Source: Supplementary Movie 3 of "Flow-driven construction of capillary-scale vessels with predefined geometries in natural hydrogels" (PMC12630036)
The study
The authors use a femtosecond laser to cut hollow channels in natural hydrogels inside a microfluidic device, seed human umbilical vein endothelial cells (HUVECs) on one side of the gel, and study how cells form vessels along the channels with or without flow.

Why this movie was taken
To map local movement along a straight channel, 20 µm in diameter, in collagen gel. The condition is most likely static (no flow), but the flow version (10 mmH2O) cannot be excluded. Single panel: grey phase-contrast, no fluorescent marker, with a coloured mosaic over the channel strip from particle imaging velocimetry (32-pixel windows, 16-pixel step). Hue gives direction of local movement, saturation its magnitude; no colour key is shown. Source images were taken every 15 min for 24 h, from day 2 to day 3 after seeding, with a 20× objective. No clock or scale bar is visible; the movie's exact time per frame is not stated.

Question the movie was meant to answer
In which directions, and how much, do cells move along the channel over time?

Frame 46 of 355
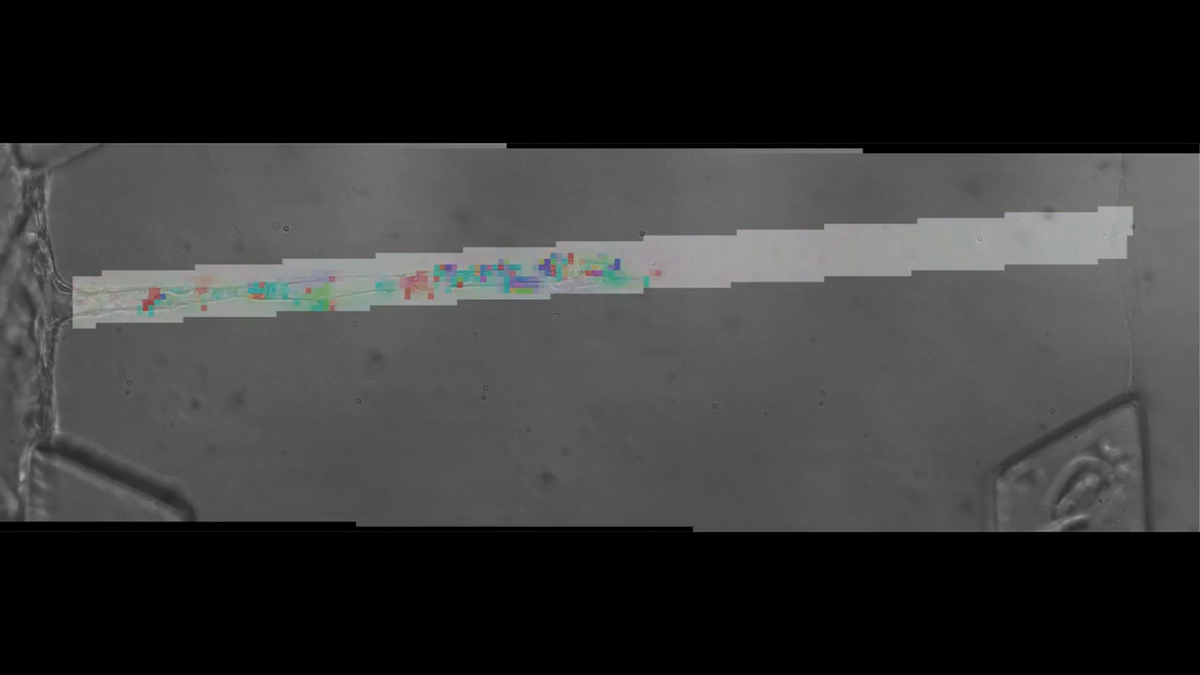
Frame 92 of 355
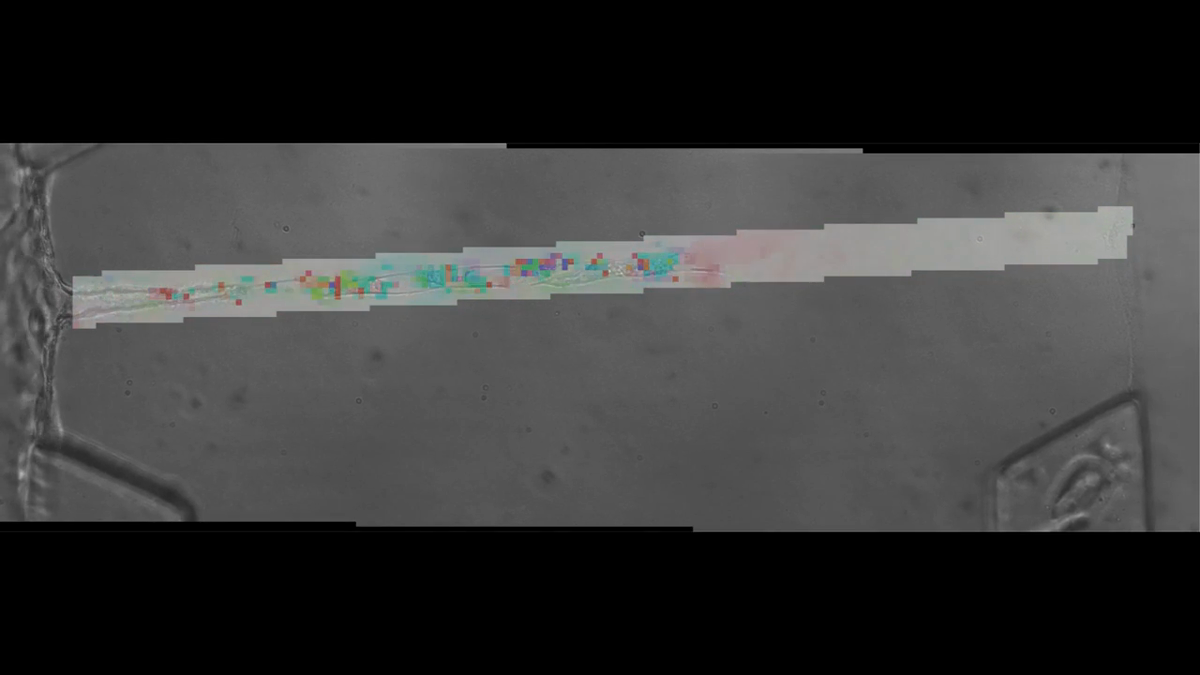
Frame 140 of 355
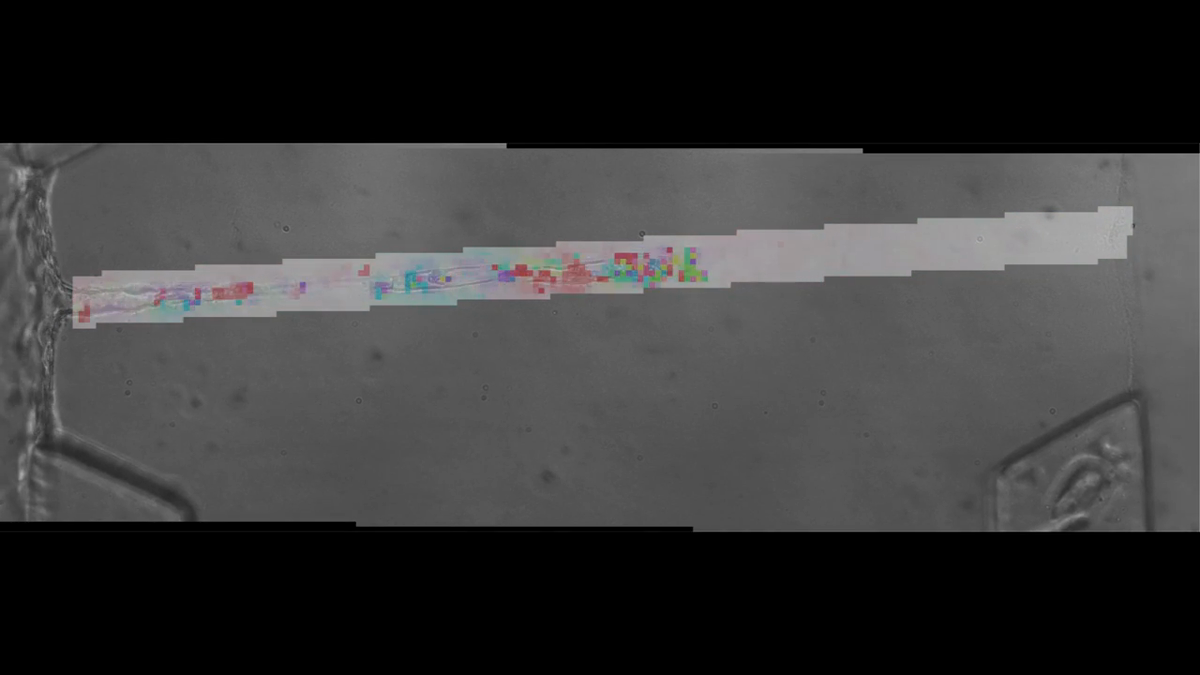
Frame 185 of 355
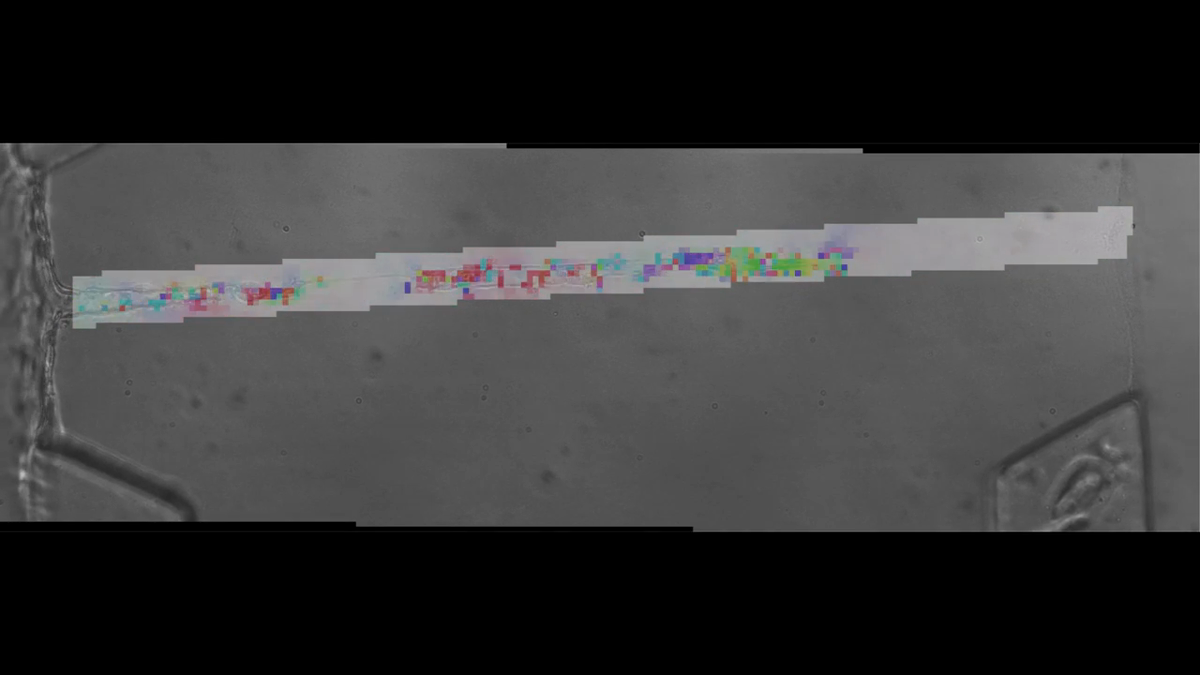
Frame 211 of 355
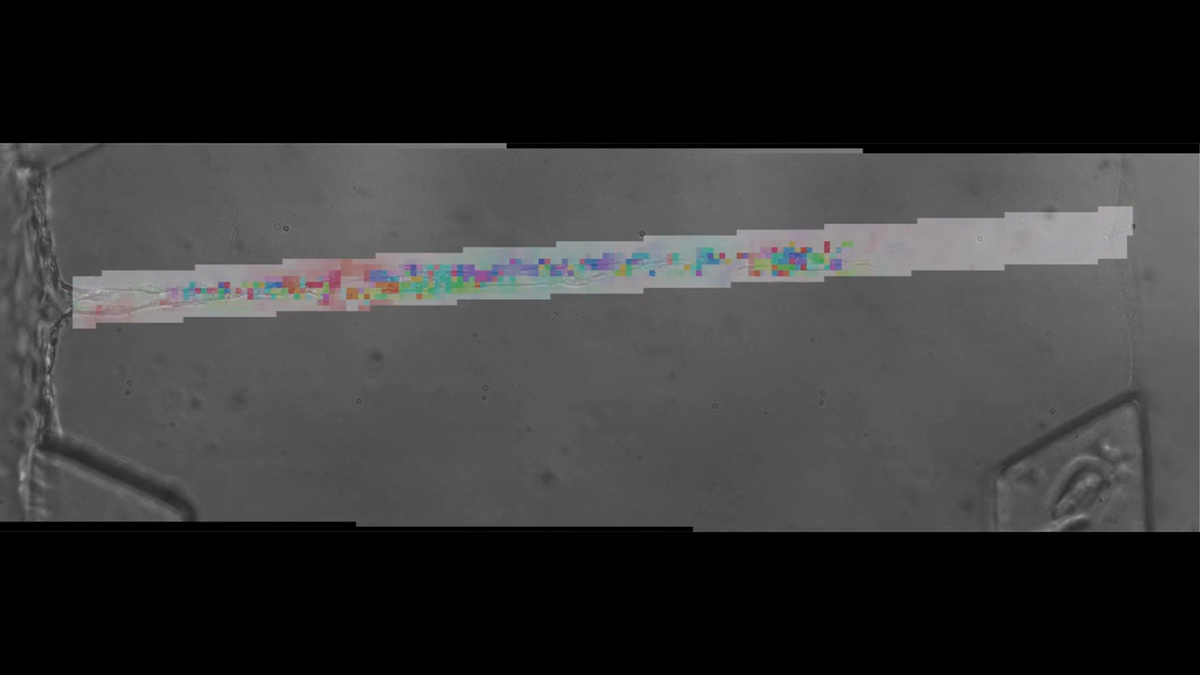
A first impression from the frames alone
The leader rounds up, probably to divide, and the gel recoils on both sides. Seen: the long leader becomes a sphere, the gel ahead moves forward, the strand behind moves rearward, and the motion front stalls. A gel particle ahead returns while distant marks stay still. In the recording without the mosaic a furrow follows. Established: cells entering mitosis lose adhesion and round up. Inference: one division at the tip both unloads the matrix and stalls the whole strand's advance, so the tip cell seems to carry much of the front's tension. Mitosis is unlabelled.

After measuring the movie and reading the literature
Front cell rounds, divides; nearby gel springs back
In one recording, the vessel cell leading a strand through a narrow collagen channel balls up and apparently divides, and the gel it had been pulling springs back away from it, most clearly behind the cell.

This rests on one leader cell in one recording. Tests that would settle cause (labelled chromatin, embedded beads, blocked mitosis, a second leader division) cannot be run on these files, and no independent repeat exists.

A strand of HUVECs advances along a 20 um channel in collagen under static conditions; the caption file confirms this and the 15-min interval. The unmarked movie mmc10 is the same recording, image for image, so the cell can be seen without the mosaic.

The leader is elongated with a thick forward protrusion until main frame 102, a smooth sphere by frame 113, furrowed at frame 132, then respreads. It stays round for about 1-1.5 h. In phase contrast this looks like division; without a DNA label that stays an inference.

The gel behind responds clearly. It had been pulled forward; at rounding it moves rearward by up to 1.1 px in windows and 2.4 px for one spot, about 0.5-1.2 um, and is loaded again after respreading. The motion decays to 0.1-0.2 px within the same image tile, so tile drift does not explain it. The first reader's still marks need care: the sharp rings repeat at the tile spacing and are probably optical dust.

Ahead, the evidence is thinner. One speck, drawn back before, returns at rounding, and the mosaic colour agrees. But windows below the channel and farther along the axis hardly move. So recoil "on both sides" is supported only near the former protrusion tip, and the opening index, chosen after the fact, mostly reflects the gel behind.

A smaller outward step comes at main frames 125-129, just before the furrow, as the last fibre ahead disappears. Fibre release and the spindle-driven pushing reported for cells dividing in collagen (PMC7887597) both fit.

The wider claim is weak. The motion front falls from about 700-720 to 650-670 px and is back at 705 within about two hours, but it had slowed before rounding. Followers, read by eye, stopped at about the time of rounding and did not restart with the leader. This does not show that one division stalled the strand, or that the tip carries most of the tension. Under flow a rounding follower did not stop the front, but gel motion there could not be measured.

The passages read describe no such event, and Fig. 5 skips from 6 h to 12 h, either side of it. Relaxation when a contractile cell rounds or withdraws is expected biology. What remains is one measured case beside an endothelial leader: a new instance of a known kind.

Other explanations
1) Stage or tile drift. For: stitched tiles, a global shift at k6-9, about 0.1 px drift at k33. Against for the first step: steep spatial decay within one tile, gel edge nearly still. About 0.03.
2) Non-mitotic rounding (blebbing, detachment, sick cell). For: no DNA marker; debris around the cell and fragmentation later. Against: 1-1.5 h round phase, one furrow, respreading, later separable bodies. About 0.1.
3) Mitotic pushing along the division axis (PMC7887597). For the second step: one or two images before the furrow, outward on both sides; about 0.4, competing with loss of the last fibre. For the first step about 0.05: the cell is then shortening, about 2 h before the furrow.
4) Ordinary protrusion withdrawal, not specific to mitosis. For: the only clear forward recoil is at the former protrusion tip; other local recoils occur in the kymograph. Against: the rearward recoil is the strongest near this site. Overlaps with the main explanation; one event cannot separate them. About 0.4 that mitosis adds nothing beyond withdrawal.
5) PIV or mosaic artefact. Against: specks and windows outside the mosaic, and the mosaic-free movie, move too. About 0.03.

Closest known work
Nearest opened (passages): PMC7887597, cancer and MCF10A cells dividing in collagen push gel outward along the division axis, most at anaphase B and telophase; spread cells included. Same: collagen displaced outward around a dividing cell; it may explain the second step. Left as new: recoil at rounding, before the furrow, beside an endothelial leader in a channel. Abstract openings only, not opened: PMC6946139 (endothelial sprout protrusions growing and retracting, related to matrix displacement by SPIM; no division mentioned in the opening; may cover most of the mechanism); PMC4763258 (tip and stalk cells interact differently with matrix); PMC4872764 (more cells stay elongated through mitosis in 3D collagen, unlike this cell); PMC4610218 (endothelial division in zebrafish sprouts). Loss of adhesion and traction at mitotic rounding is established knowledge, not a paper opened here. Only 4 searches were made.

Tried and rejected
Went against the reading: near-zero gel motion below the channel ahead and at x 800-880 on axis during the first recoil; front slowed before rounding; followers did not restart with the leader. Rejected: time-matching with a wrong offset, r about 0.2 (redone in 20); large blob shifts on the mosaic's staircase edges; rings as fiducials; the k6-9 global shift; integer tracking of a speck near (675,78), confused by debris; recoil around the round follower under flow, too noisy, no conclusion. Follower positions were read by eye. The PDMS post was judged from the arrow map only. A check failed (missing library).

